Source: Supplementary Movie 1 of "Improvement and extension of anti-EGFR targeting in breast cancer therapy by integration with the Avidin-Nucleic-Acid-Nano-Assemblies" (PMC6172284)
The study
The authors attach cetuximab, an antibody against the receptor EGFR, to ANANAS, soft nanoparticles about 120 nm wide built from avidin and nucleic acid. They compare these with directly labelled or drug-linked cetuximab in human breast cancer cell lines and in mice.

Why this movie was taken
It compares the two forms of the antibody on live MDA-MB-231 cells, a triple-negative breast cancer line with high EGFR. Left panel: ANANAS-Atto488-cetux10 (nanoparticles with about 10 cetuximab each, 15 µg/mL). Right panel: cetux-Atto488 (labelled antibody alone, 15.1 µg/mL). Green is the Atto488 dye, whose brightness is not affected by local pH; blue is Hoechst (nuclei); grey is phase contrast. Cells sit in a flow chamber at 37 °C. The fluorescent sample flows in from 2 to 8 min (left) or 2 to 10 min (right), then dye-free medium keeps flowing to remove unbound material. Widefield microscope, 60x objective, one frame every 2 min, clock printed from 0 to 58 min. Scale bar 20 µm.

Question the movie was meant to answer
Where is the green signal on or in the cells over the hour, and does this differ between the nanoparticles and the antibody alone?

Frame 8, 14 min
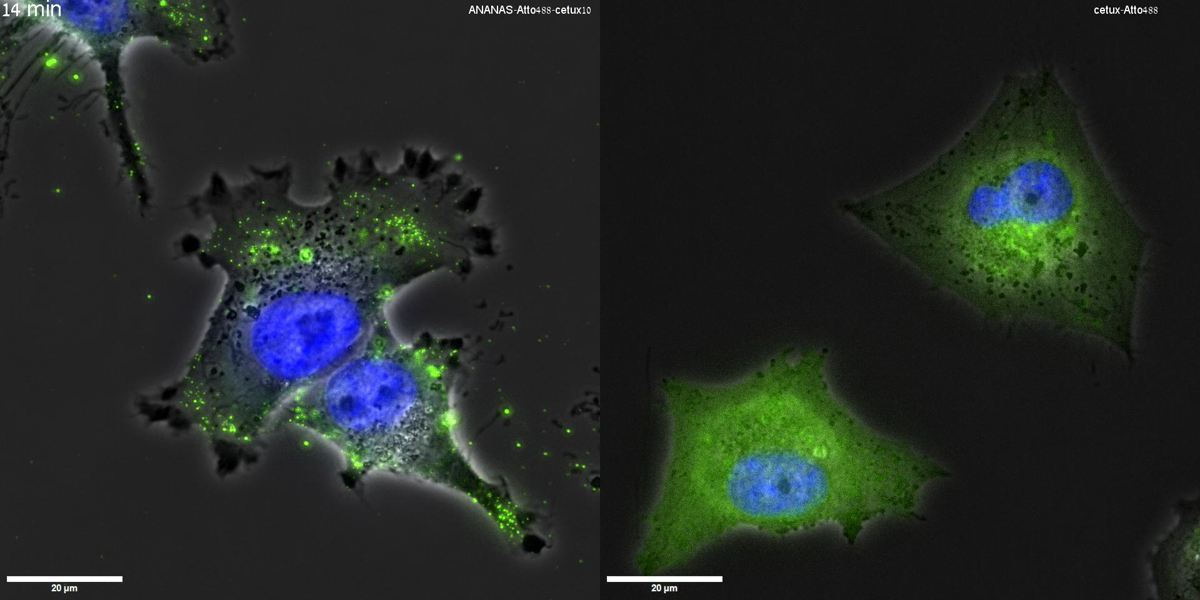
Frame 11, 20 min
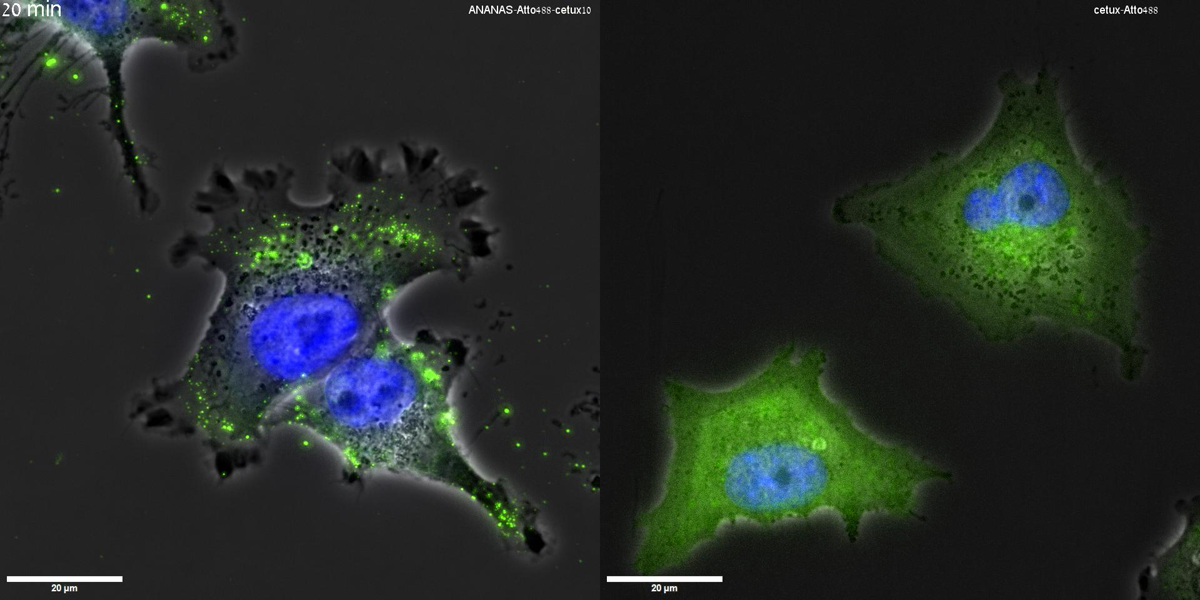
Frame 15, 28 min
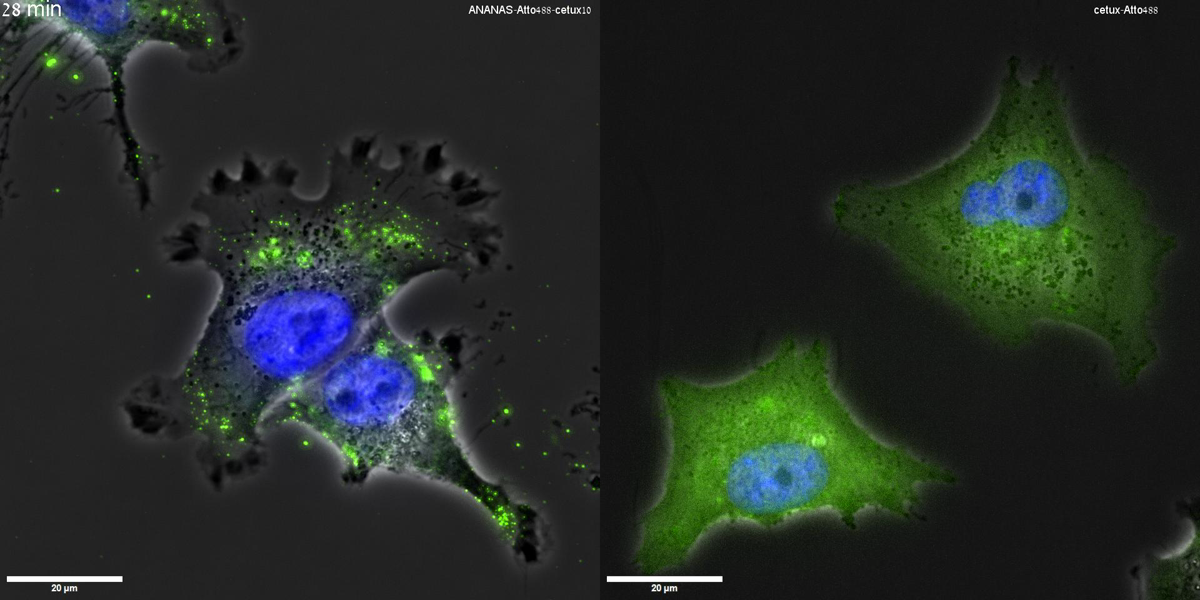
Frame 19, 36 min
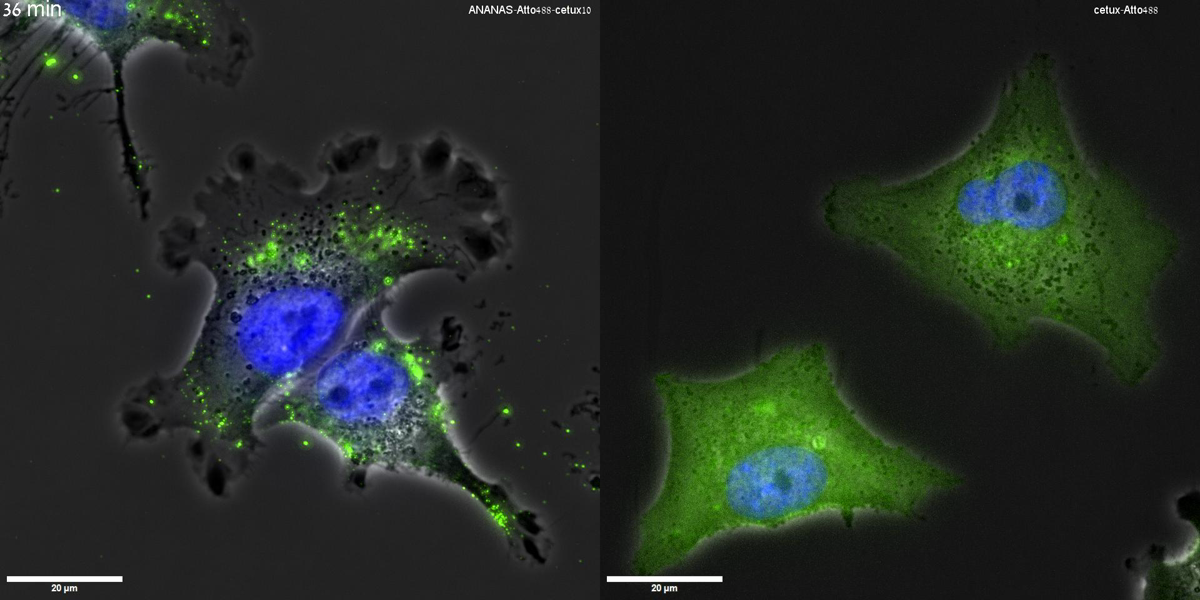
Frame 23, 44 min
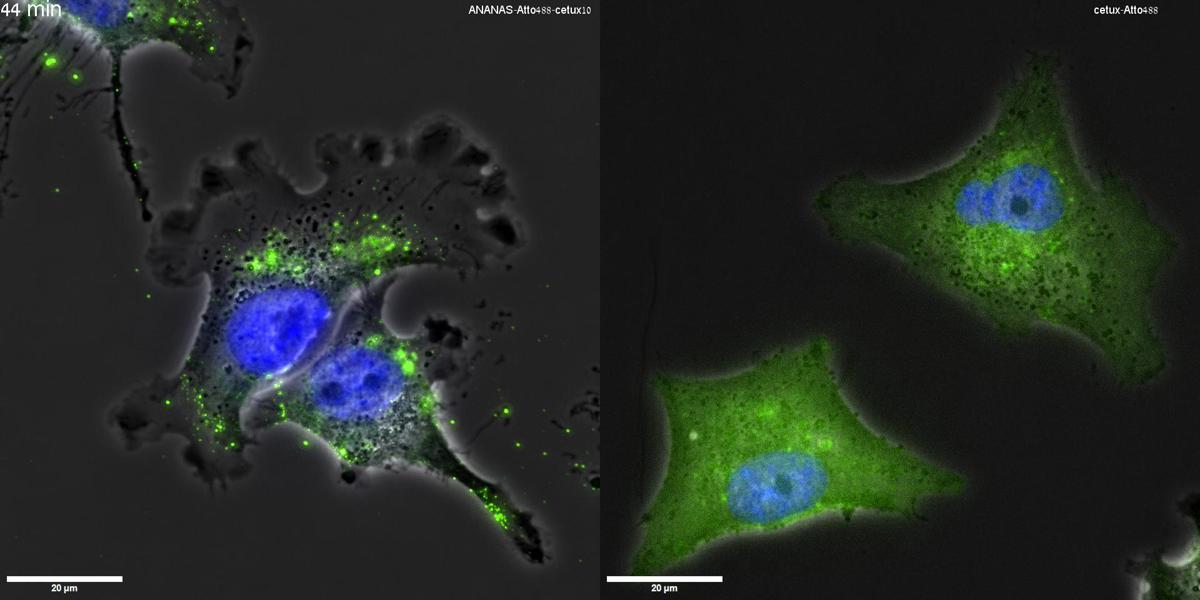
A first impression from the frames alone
A very long, thin, wavering filament grows from the lower cell's corner during washing, then is lost. No earlier note mentions this. The filament is absent at 10 and 12 min. At 14 min a thin dark line about 6 µm long appears just above the cell's corner. It is roughly 13 µm long at 16 min and 25-30 µm at 18 min, and later reaches about 35-38 µm (eye estimates from the close-up scale). That is about 3-7 µm/min at first, followed by a plateau. Its outline changes from straight to wavy (clear at 38 min) and parts fade in and out of focus, so it is probably a free strand in the medium and not a process adhering to glass. It is shorter at 44 min and not visible from 46 min. It has no obvious Atto488, although the cell it seems to arise from is coated with antibody. Membrane tethers drawn out by flow, tunnelling-nanotube-like processes and very long filopodia are known structures that could look like this. A flow-drawn tether is my preferred guess, because growth starts soon after washing begins. A snagged debris or matrix fibre remains a serious alternative.

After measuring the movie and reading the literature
A breast cancer cell grows one long whisker
Beside one breast cancer cell a free-waving whisker lengthened to about 60 µm, stayed that long for about 18 minutes and then disappeared, in a flow that by estimate is too gentle to have pulled it out; whether the cell itself grew it is untested.

What cannot be tested comes first: nothing here shows that the strand is joined to the cell, what it is made of, or how it answers to flow. There is one strand, beside one of the two wholly visible antibody-side cells.

The strand itself is real. A thin phase-dark line stands in empty medium from about 14 to 44 min and is gone by 46 min. Its ridge score is high in 14 of 15 frames from 16 to 44 min, while a neighbouring strip stays flat.

Two details of the first reading change. It does not start at the upper-left corner: it runs past it and down the left flank to near the lower-left projection, clearest at 18, 24 and 44 min, so it is about 59 µm long. And a blurred stub was already beside the cell at 12 min. From 14 to 22 min the visible tip advances about 4.2 µm/min, then holds within about 1 µm in most frames for about 18 min. It shortens by 13 µm at 42-44 min, then vanishes. One measurement goes against clean growth: at 12 and 14 min the score is already raised beyond the visible tip, so part of the lengthening may be a strand coming into focus. Parallel lines in many frames fit sway, but defocus or a bundle is not excluded. Green dye along it cannot be judged.

A tether pulled out by flow is poorly supported. The stated shear is 0.02 dyn/cm2. My drag estimate is about 1 pN or less, below usual tether forces. Parasite tethers extended at 0.31 Pa and above, past a threshold, against 0.002 Pa here. Drag rises with length, so steady growth and a sharp stop is the wrong shape.

An actively growing, flexible protrusion combed into line by flow fits better; I now put it at about 50%. A snagged fibre, about 25%, remains the main rival. Actin versus tubulin cannot be told.

Movie 6 is a partial match in 1 of 5 other movies: strands beside two withdrawing cells, over ten times slower, perhaps a different structure. Sampled frames of the other four show none. No link to cetuximab can be drawn.

The source paper does not mention it in the passages read; Fig. 4b does not mark it; Fig. 5d was not viewed. The nearest opened paper describes actin-grown nanotubes longer than filopodia. A membrane dye with actin and tubulin markers, with flow stopped and reversed, would decide.

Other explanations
1. Snagged fibre or debris sliding, swinging or coming into focus, about 25%. FOR: no proof of attachment; raised score beyond the visible tip at 12 and 14 min; abrupt loss; moving medium. AGAINST: progressive lengthening from the cell edge; tip repeatable for about 18 min; shortening before loss.

2. Flow-drawn membrane tether (first reader's choice), about 13%. FOR: free processes point the same way; it appears after washing starts. AGAINST: the paper gives 0.02 dyn/cm2 after loading. My estimate, not a measurement, is a drag of about 0.1-1 pN on the strand, against roughly 10 pN or more needed for a tether (established knowledge). T. cruzi tethers needed a threshold shear, in tests from 0.31 Pa up, about 150 times the 0.002 Pa here. Drag rises with length, so steady growth then a stop is not expected; no tip bead seen. Loading at 0.1 ml/min was probably about 0.1 dyn/cm2 (manufacturer's factor from memory), so the strand probably grew after flow fell. A low-tension patch or unseen load could rescue it.

3. Microtubule-based, microtentacle-like protrusion, about 7%. FOR: long, flexible, free, known in breast tumour cells. AGAINST: described for detached cells; this cell is spread.

4. Retraction fibre freed from glass, about 4%. AGAINST: nothing seen on that path at 0 or 10 min and the edge hardly moved. More plausible for Movie 6.

5. Imaging artefact, about 1%: the flank control is flat.

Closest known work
Nearest opened: PMC10711657 (passages): actin-driven outward extension produces tunnelling nanotubes longer than mean filopodia. Same: outward-growing, very long thin process. Differs: actin and Eps8/IRSp53 evidence, cell-to-cell context; no flow passage found. Left as new here: one uncaptured strand in a spread MDA-MB-231 cell, with its lengthening, hold and loss under near-zero shear.
PMC10032539 (opened, passages): shear-drawn membrane nanotubules of T. cruzi. Same: thin strand under flow. Differs: shear over 100 times higher, extension in seconds then creep, held at both ends.
PMC7409202 (opened, passages): filopodium length in tumour cells follows hyaluronan synthesis, citing extremely long protrusions. Differs: no single-strand kinetics or flow in the passages read.
PMC4891134, PMC4467435 (search abstracts only): microtentacles of detached breast tumour cells, tubulin-based.
PMC4928115 (search abstract only): 2-30 µm tethers of rolling neutrophils at 10 dyn/cm2, 500 times this shear.

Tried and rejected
Integrated darkness, to prove one swaying strand: too noisy (null sd 7.7 per bin). Atto488 along the strand: uninformative, green clipped and compressed. Automatic tip detection disagreed with the eye at 12, 14, 26 and 40 min; the 12 and 14 min cases count against clean growth. Flow direction could not be measured; "downstream" is inferred from common direction. Movie 6 kinetics read by eye; the tip leaves the field after 378 min. The phase-dark vesicle, about 2.6 µm, at the base at 48 min was considered as the retracted strand: coincidence not excluded, not used. First imaging script crashed.

